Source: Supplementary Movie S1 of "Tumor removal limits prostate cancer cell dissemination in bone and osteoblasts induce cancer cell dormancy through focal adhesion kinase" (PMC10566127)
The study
The authors ask how cells of the bone environment and drugs affect the proliferation and dormancy of human prostate cancer cells, and test the role of focal adhesion kinase (FAK) using inhibitors such as PF-562,271 (PF-271).

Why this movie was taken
It is probably the vehicle (DMSO) control for a matching movie of cells given 1 µM PF-271. The cells are live C4-2B human prostate cancer cells overexpressing GFP-tagged mouse FAK; green shows where GFP-FAK is. There is no separate nuclear marker. Single panel, IncuCyte S3 time-lapse; the printed clock runs from 0d 0h 0m to 1d 11h 0m in 22 frames. The legend for this experiment states imaging every 2 h. No scale is given.

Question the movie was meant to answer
Where in the cell is GFP-FAK, and does its distribution or brightness change over time under this condition?

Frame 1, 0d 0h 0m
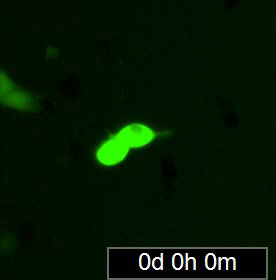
These are C4-2B cells, a bone-tropic human prostate cancer line, carrying extra FAK fused to GFP. FAK is a cytoplasmic tyrosine kinase: when integrins bind matrix, it is recruited to focal adhesions, autophosphorylates at Y397 and docks Src, feeding signals for adhesion turnover, spreading, survival and proliferation. It can also enter the nucleus, where work in other cells links it to p53 turnover and transcription. An inhibitor such as PF-271 blocks its kinase activity without necessarily removing the protein, so this probable vehicle control should show where FAK sits, and how much there is, while it can still signal.

At the start, GFP-FAK fills the bodies of what are probably two closely apposed cells, perhaps recent daughters, since two rounded lobes meet at a waist; a single constricted cell remains possible. They look compact and poorly spread, but one extends a thin, weakly labelled process, so it is probably making some contact with the substrate. The label shows a large, diffuse pool rather than distinct adhesion plaques, though saturation would hide these and any nuclear boundary. One lobe has a small, dimmer patch near its edge, perhaps a vacuole or part of a nucleus. Neighbouring cells are much dimmer, suggesting that expression varies from cell to cell.

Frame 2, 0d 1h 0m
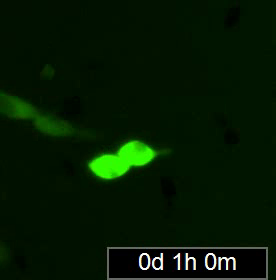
The cells are actively reshaping and moving in the hour between frames, after allowing for a shift of the whole field. The bright pair now looks more clearly like two cells joined at a narrow contact. The waist has deepened, and the cell without the long process has swung slightly about the junction and drawn its outer end into a point, probably through actin-driven protrusion and new matrix contact. Its partner stays in place and keeps its thin process, as if anchored there.

The dimmer neighbours have moved more, by roughly a cell length toward the bright pair. The leading one extends a long, faint process ahead of it, consistent with crawling, though no adhesions can be resolved.

GFP-FAK still fills the bright cell bodies. The dim patch persists in one, and a smaller one has appeared in the other, perhaps a vacuole or an area thinned by spreading. Saturation prevents judging any change in the amount of FAK.

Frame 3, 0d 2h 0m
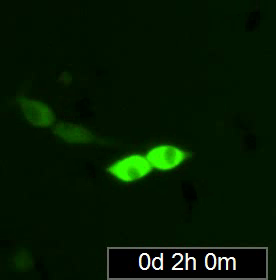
The bright pair is pulling apart and probably flattening, and GFP-FAK now looks mainly cytoplasmic. After allowing for another whole-field shift, the cell with the process has advanced toward that process's tip, which hardly moved, so the process has shortened. This fits a cell pulling its body toward an anchored adhesion by actomyosin contraction. Its partner stays put and keeps its pointed end, leaving only a narrow contact between them. They may be daughters spreading after division, but no division was seen.

The small dim patches have grown into distinct ovals, one in each cell. Their size and one-per-cell number make nuclei more likely than the vacuoles suggested earlier, though there is no nuclear marker. As the cells thin, less labelled cytoplasm would overlie the nucleus and reveal its lower GFP-FAK; import or export need not have changed. Some signal remains there, from nuclear FAK or overlying cytoplasm.

The dim neighbours barely moved, but the gap between them is clearer.

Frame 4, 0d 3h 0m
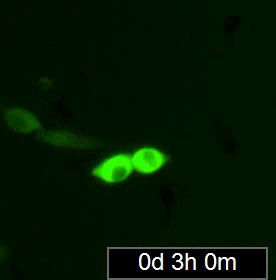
The bright pair has drawn together rather than separating, so contraction now seems to dominate over spreading. Relative to stationary marks in the field, the cell whose process shortened earlier keeps its outer tip in place while its body becomes shorter and rounder. Its partner's pointed end and body have moved toward it. This fits actomyosin tension pulling the still-joined pair toward a persistent adhesion, and it weakens my earlier reading that they were pulling apart and flattening.

GFP-FAK remains mainly cytoplasmic. The low-signal region is larger and sharper in the partner and more irregular in the rounder cell, still one per cell, which strengthens the case for nuclei. Because the outlines did not spread, nuclear repositioning or a focus change could explain this better than thinning; FAK export is not shown.

The dim neighbours advance toward the pair, the leader elongating and moving farther than its follower. FAK-dependent adhesion turnover may support this crawling, but no adhesions are resolved.

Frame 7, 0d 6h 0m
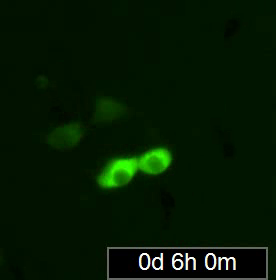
The bright pair stays attached but strains at its junction. The cell that had a single pointed end replaces it within an hour with a broad, blunt edge. Its partner holds its anchored tip through 5 h, then rounds off that end by 6 h as its body shifts outward, drawing the contact into a narrow neck. Contraction is therefore not simply winning, as I suggested earlier; the cells probably alternate between pulling in and protruding as adhesions form and release.

The dim leader migrates fastest. It sweeps beside the pair by 4 h, spreading into a thin, fainter fan, then turns away and becomes compact. The dimming probably reflects thinning rather than FAK loss. Contact-induced repolarization could explain the turn, but contact is unclear. Its follower advances steadily.

GFP-FAK remains cytoplasmic. Each bright cell keeps one smooth, round low-signal region despite these shape changes, strengthening the nuclear reading, with no evident nuclear accumulation or adhesion plaques.

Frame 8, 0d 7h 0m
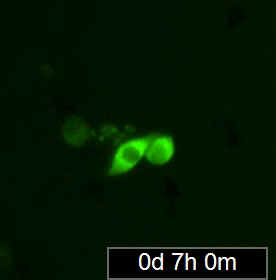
One of the faint neighbours, almost certainly the leader, has broken up. Its compact body is gone, and a cluster of small fragments, some brighter than its body was, lies between the follower and the bright pair, about one cell length from its last position. Together the fragments carry about as much GFP-FAK signal as the whole leader did an hour earlier. That fits apoptotic fragmentation of the cell better than a little debris left behind by a crawling cell, although no death marker confirms it. If a cell did die under vehicle, that is one event and says little about FAK. The follower has rounded up while drifting toward the pair, which could mean loosened adhesion, early mitosis or stress.

In the bright pair, the blunt-ended cell advances on its partner, its outer end narrowing to a point that lags behind the body like a trailing tail. Its inner side extends a thinner sheet along the partner, closing the neck. The partner stays in place and becomes rounder.

GFP-FAK still surrounds a clear nucleus in the elongated cell. The partner's nuclear region is less distinct, probably because rounding puts more labelled cytoplasm above and below it; nuclear import is not shown.

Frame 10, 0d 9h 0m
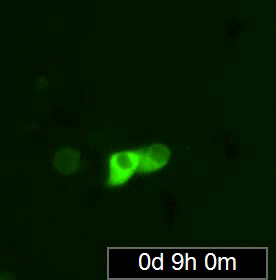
The partner cell has reversed its internal polarity. At 8 h its nucleus, reappearing as a low-GFP-FAK oval, lies near the junction with labelled cytoplasm on the outer side. By 9 h it is at the outer end, and cytoplasm extends toward its neighbour, replacing the narrow neck with a broad contact. Cytoskeletal forces, or rotation of a loosely attached cell, could do this. The partner also looks dimmer, but the pair's summed signal hardly changes over these two hours, so loss of FAK cannot be inferred.

The neighbour keeps its tail tip almost fixed while its body broadens and the tail thickens, consistent with a persistent attachment. GFP-FAK still surrounds its nucleus, without resolved plaques.

The follower stays round and undivided over two hours, moving away from the pair mostly in the first hour, so loose adhesion now seems likelier than mitosis. The fragments spread apart by 8 h, each dimmer but with their combined signal nearly unchanged. By 9 h nearly all of it has gone, leaving a faint haze in their place. They probably broke down, washed away or lifted out of focus; none of these is shown directly.

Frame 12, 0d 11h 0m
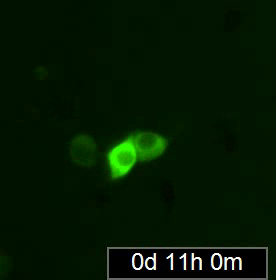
The bright pair reshapes through another pull-and-yield cycle. By 10 h the tailed cell has stretched toward its partner, which has rounded and extended a faint, thin process from its outer side. By 11 h the stretched cell has shortened and rounded, mainly by giving way at the junction, while its tail tip stays almost where it was. Its rear attachment therefore probably held, and the cell-cell side yielded. The partner has broadened along the junction, while its process is reduced to a pointed end. Actomyosin tension and renewed spreading probably explain this.

The partner's nucleus moves part of the way back toward the junction, leaving cytoplasm around the outer end and along one flank, so the polarity reversal I noted earlier was transient.

GFP-FAK still surrounds both nuclei. The tailed cell's nuclear region looks slightly brighter at 11 h, probably because rounding adds overlying cytoplasm; import is not shown.

The follower moves steadily toward the pair, over half its diameter in two hours. Still roundish and undivided since 7 h, it is probably loosely attached.

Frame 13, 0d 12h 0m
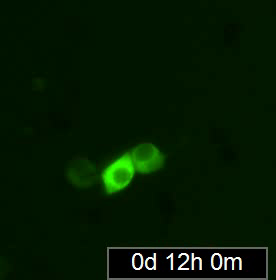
The bright pair stays joined while each cell shifts its shape slightly. After allowing for a whole-field shift, the cell that had shortened keeps its end at the junction in place but lengthens outward again at the tail side, carrying its nucleus with it. Renewed protrusion and adhesion probably drive this. Its partner becomes more compact and blunts its pointed outer end, and a clearer dim seam now separates the two cells, suggesting less overlap at their contact.

The partner's nucleus now presses against one side of the cell, with most GFP-FAK in a crescent of cytoplasm opposite. The bright cell's nuclear region is darker and sharper again, so its slight brightening at 11 h was probably cell thickness or focus, not import.

The follower moves about a third of its diameter, but alongside the pair rather than toward it; the gap narrows mainly because the bright cell's outer end extends into it. The follower also shows a faint cytoplasmic crescent beside a dimmer area, probably its nucleus, which fits an interphase cell beginning to flatten and further weakens the mitosis idea.

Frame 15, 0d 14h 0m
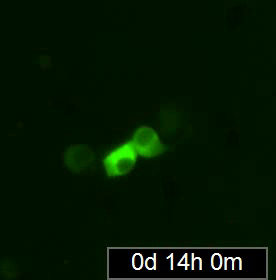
The bright pair stays joined while each cell reorganizes internally. In the brighter cell, the nucleus shifts off-center over two hours until it presses against one flank, leaving most GFP-FAK cytoplasm near the junction and along the opposite side. Its outer end changes from a point to a blunt, squared edge although the body hardly moves. Cytoskeletal forces on the nucleus and a local edge rearrangement probably explain this better than migration. The partner regrows a tapered outer process by 13 h and keeps it, while rounding around its nucleus and narrowing the contact, as if renewed outward traction is straining the junction.

GFP-FAK remains mostly cytoplasmic, without resolved plaques or evident nuclear accumulation.

The follower stalls, then retreats slightly by 14 h, reopening its gap to the pair. It looks rounder and its cytoplasmic crescent is less distinct, so my suggestion that it was flattening now looks wrong; weak attachment fits better. A faint haze beyond the partner may be an out-of-focus cell or debris.

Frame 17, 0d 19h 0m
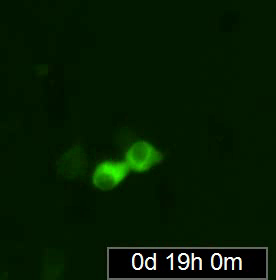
The bright pair keeps its junction while both cells repolarize. By 15 h the partner has drawn its tapered process into a blunt outer end and stretched outward, its nucleus against one flank and a dim seam narrowing the contact. Across the four-hour gap to 19 h, it rounds around a more central nucleus and has a short, pointed outer process again, so protrusion and withdrawal still alternate. The brighter cell changes little by 15 h, but by 19 h its nucleus lies at a rounded outer end and its cytoplasm tapers to a neck at the junction. Cytoskeletal repositioning of the nucleus and tension on a persistent cell-cell contact probably explain this.

GFP-FAK stays mainly cytoplasmic, without resolved plaques or evident nuclear accumulation. Neither cell has visibly divided, but this is too short to infer dormancy.

The follower has become dimmer and angular; spreading, deterioration or defocus could explain that. The haze was disc-like at 15 h, favouring an out-of-focus cell; similar haze near the junction at 19 h may be the same cell.

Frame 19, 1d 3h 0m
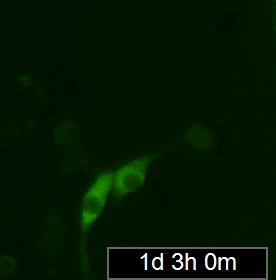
The bright pair has shifted from rounding and pulling to elongated, polarized crawling. By 23 h the brighter cell sends out a long process with a widened tip, probably a protrusion stabilized by new matrix adhesions, while its partner moves away, leaving only faint thin extensions bridging the gap. By 1d 3h the brighter cell's body has advanced about a cell length along that process, which reaches still farther. Its partner reverses and follows, restoring a close contact and leaving a faint outer strand that is probably a trailing tail near its former edge. Retained contact or shared guidance could explain the following.

GFP-FAK extends into these processes but remains mainly cytoplasmic, without resolved plaques. The brighter cell's nucleus is clearly dark. The partner's is faint at 23 h, at about 0.7 of its cytoplasm, and distinct again at about 0.4 by 1d 3h; a thicker body at 23 h is likelier than brief import. The pair's summed signal has fallen by about a third since 19 h without comparable growth in outline, so thinning alone does not explain the dimming; bleaching or less GFP-FAK is needed as well.

The follower rounds again by 23 h, and only a faint haze remains near its place by 1d 3h. The hazy round cell now lies beyond the partner, if it is the same one.

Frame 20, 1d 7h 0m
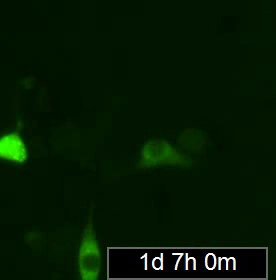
The bright pair has finally separated, with each cell now crawling on its own. Over the four-hour gap, the brighter cell has advanced more than another body length along its earlier process and is now spindle-shaped, with a thin tail pointing back toward its former neighbour. Its partner has reversed again, moving away beside the hazy round cell; it tapers on that side and may leave a faint strand toward the old contact. Opposing traction probably overcame a weak cell-cell junction, so the earlier close following was transient. Neither cell visibly divided.

GFP-FAK remains mainly cytoplasmic around both nuclei. The partner's nuclear outline is softer and the cell is dimmer: its summed signal is nearly 40% below that at 23 h although its outline is about the same size. Thinning alone cannot account for that; bleaching or less GFP-FAK is likelier.

A compact, much brighter cell has entered from outside the view, with a thin process reaching out from one side. It probably expresses far more GFP-FAK, and saturation may hide its nucleus. Fine puncta near its edge could be vesicles or small adhesions, but neither is established.

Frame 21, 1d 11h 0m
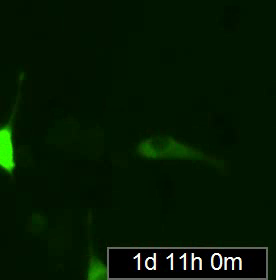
The two former neighbours now behave differently. The spindle-shaped cell crawls farther away until most of its body leaves view. Its tail tip stays almost fixed while the tail draws into a thin strand, consistent with a rear adhesion that has not released. The partner's centre hardly moves: it stretches in place, its rounded end shifting slightly one way while a longer, tapering process extends the other way, away from its old contact. Actin-driven protrusion and new adhesions probably support this. The hazy cell beside it is no longer distinct, perhaps having moved or lost focus.

The partner's nucleus is darker and sharper again within dim cytoplasm, so its earlier softness probably reflected shape or focus, not FAK import. Its summed signal is unchanged since 1d 7h, so its dimming has paused. The very bright cell narrows and withdraws toward the edge of view, leaving a longer, clearer process. Its puncta are no longer visible, perhaps hidden by saturation.

Overall, GFP-FAK stays mainly cytoplasmic, without resolved plaques or sustained nuclear accumulation. The pair lost signal without spreading to match, but possible bleaching prevents this from establishing FAK loss. No division was seen in the tracked pair, but this does not establish dormancy.

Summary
FAK is recruited to integrin adhesions, where its signalling supports spreading, adhesion turnover and survival. Here most visible GFP-FAK forms a diffuse cytoplasmic pool in C4-2B cells that repeatedly change shape. Two bright, apposed cells, perhaps daughters, start compact (0 h). From 2 h each shows one low-signal oval, probably its nucleus. Until 19 h they stay joined, alternating between drawing together and straining apart, probably through actomyosin contraction, protrusion and changing attachment. Their nuclei move within the cells, notably between 8 and 11 h and again by 19 h. Two dimmer neighbours approach early. One breaks into fragments by 7 h that together carry about its whole signal, which fits cell death; the other rounds up. By 23 h the pair elongates and crawls, briefly regains close contact at 1d 3h, then separates by 1d 7h. At the end one cell is leaving view, its tail still stretched behind, and the other stretches in place around a dark nucleus. Neither visibly divided.

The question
The movie answers this partly. Location is fairly clear: GFP-FAK is mainly cytoplasmic, extends into processes and surrounds a low-signal, probable nucleus (3, 11, 19 h; 1d 11h). The nuclear region usually reads about 0.3–0.6 of the cytoplasm, part of it from overlying cytoplasm; brief rises (11 h, 23 h) reverse. There is no sustained nuclear accumulation, and adhesion plaques are not resolved. This is a useful baseline, because PF-271 increased nuclear FAK in melanoma cells [PMC9163754]. Brightness does fall. Once saturation is nearly gone, the pair's summed signal drops by about half from 8 h to 1d 3h without comparable growth in outline, so thinning is not enough. A stationary bright speck does not fade over that period, which argues against a field-wide detection loss; GFP bleaching or less GFP-FAK remain. Before 8 h the speck and dim cells fade too, so the early fall may be partly optical. The hourly then four-hourly clock matches the next movie in the supplement, whose list pairs DMSO with PF-271; identity still rests on file order. One field cannot show a drug effect.

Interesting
1. The apposed cells dim on different schedules. They start similarly bright, but by 10 h the partner carries little more than half the other's signal; the other cell then loses more between 19 and 23 h. Uniform bleaching should dim both in proportion, so cell-specific turnover, secretion or shedding of GFP-FAK is possible; early saturation and overlap at the junction leave confidence low. Unsaturated z-stacks with a stable co-expressed fluorophore, varied light dose and FAK immunostaining would test it.

2. The pair changes from compact, joined cells to elongated crawlers between 19 h and 1d 7h. Strengthening matrix adhesion may overcome cell-cell contact. The change is clear in this one pair; its cause is uncertain. Tracking many cells with paxillin and cadherin reporters, with and without PF-271 or on different matrix coatings, would test it.

3. The nuclei switch sides within hours (8–11 h, 14–19 h) while the cells barely travel. This could reflect unstable polarity or rotation of weakly attached cells. The movement is fairly certain, the mechanism is not. Imaging nuclei, centrosomes and actin every few minutes, with LINC-complex, myosin or microtubule perturbation, could separate these.

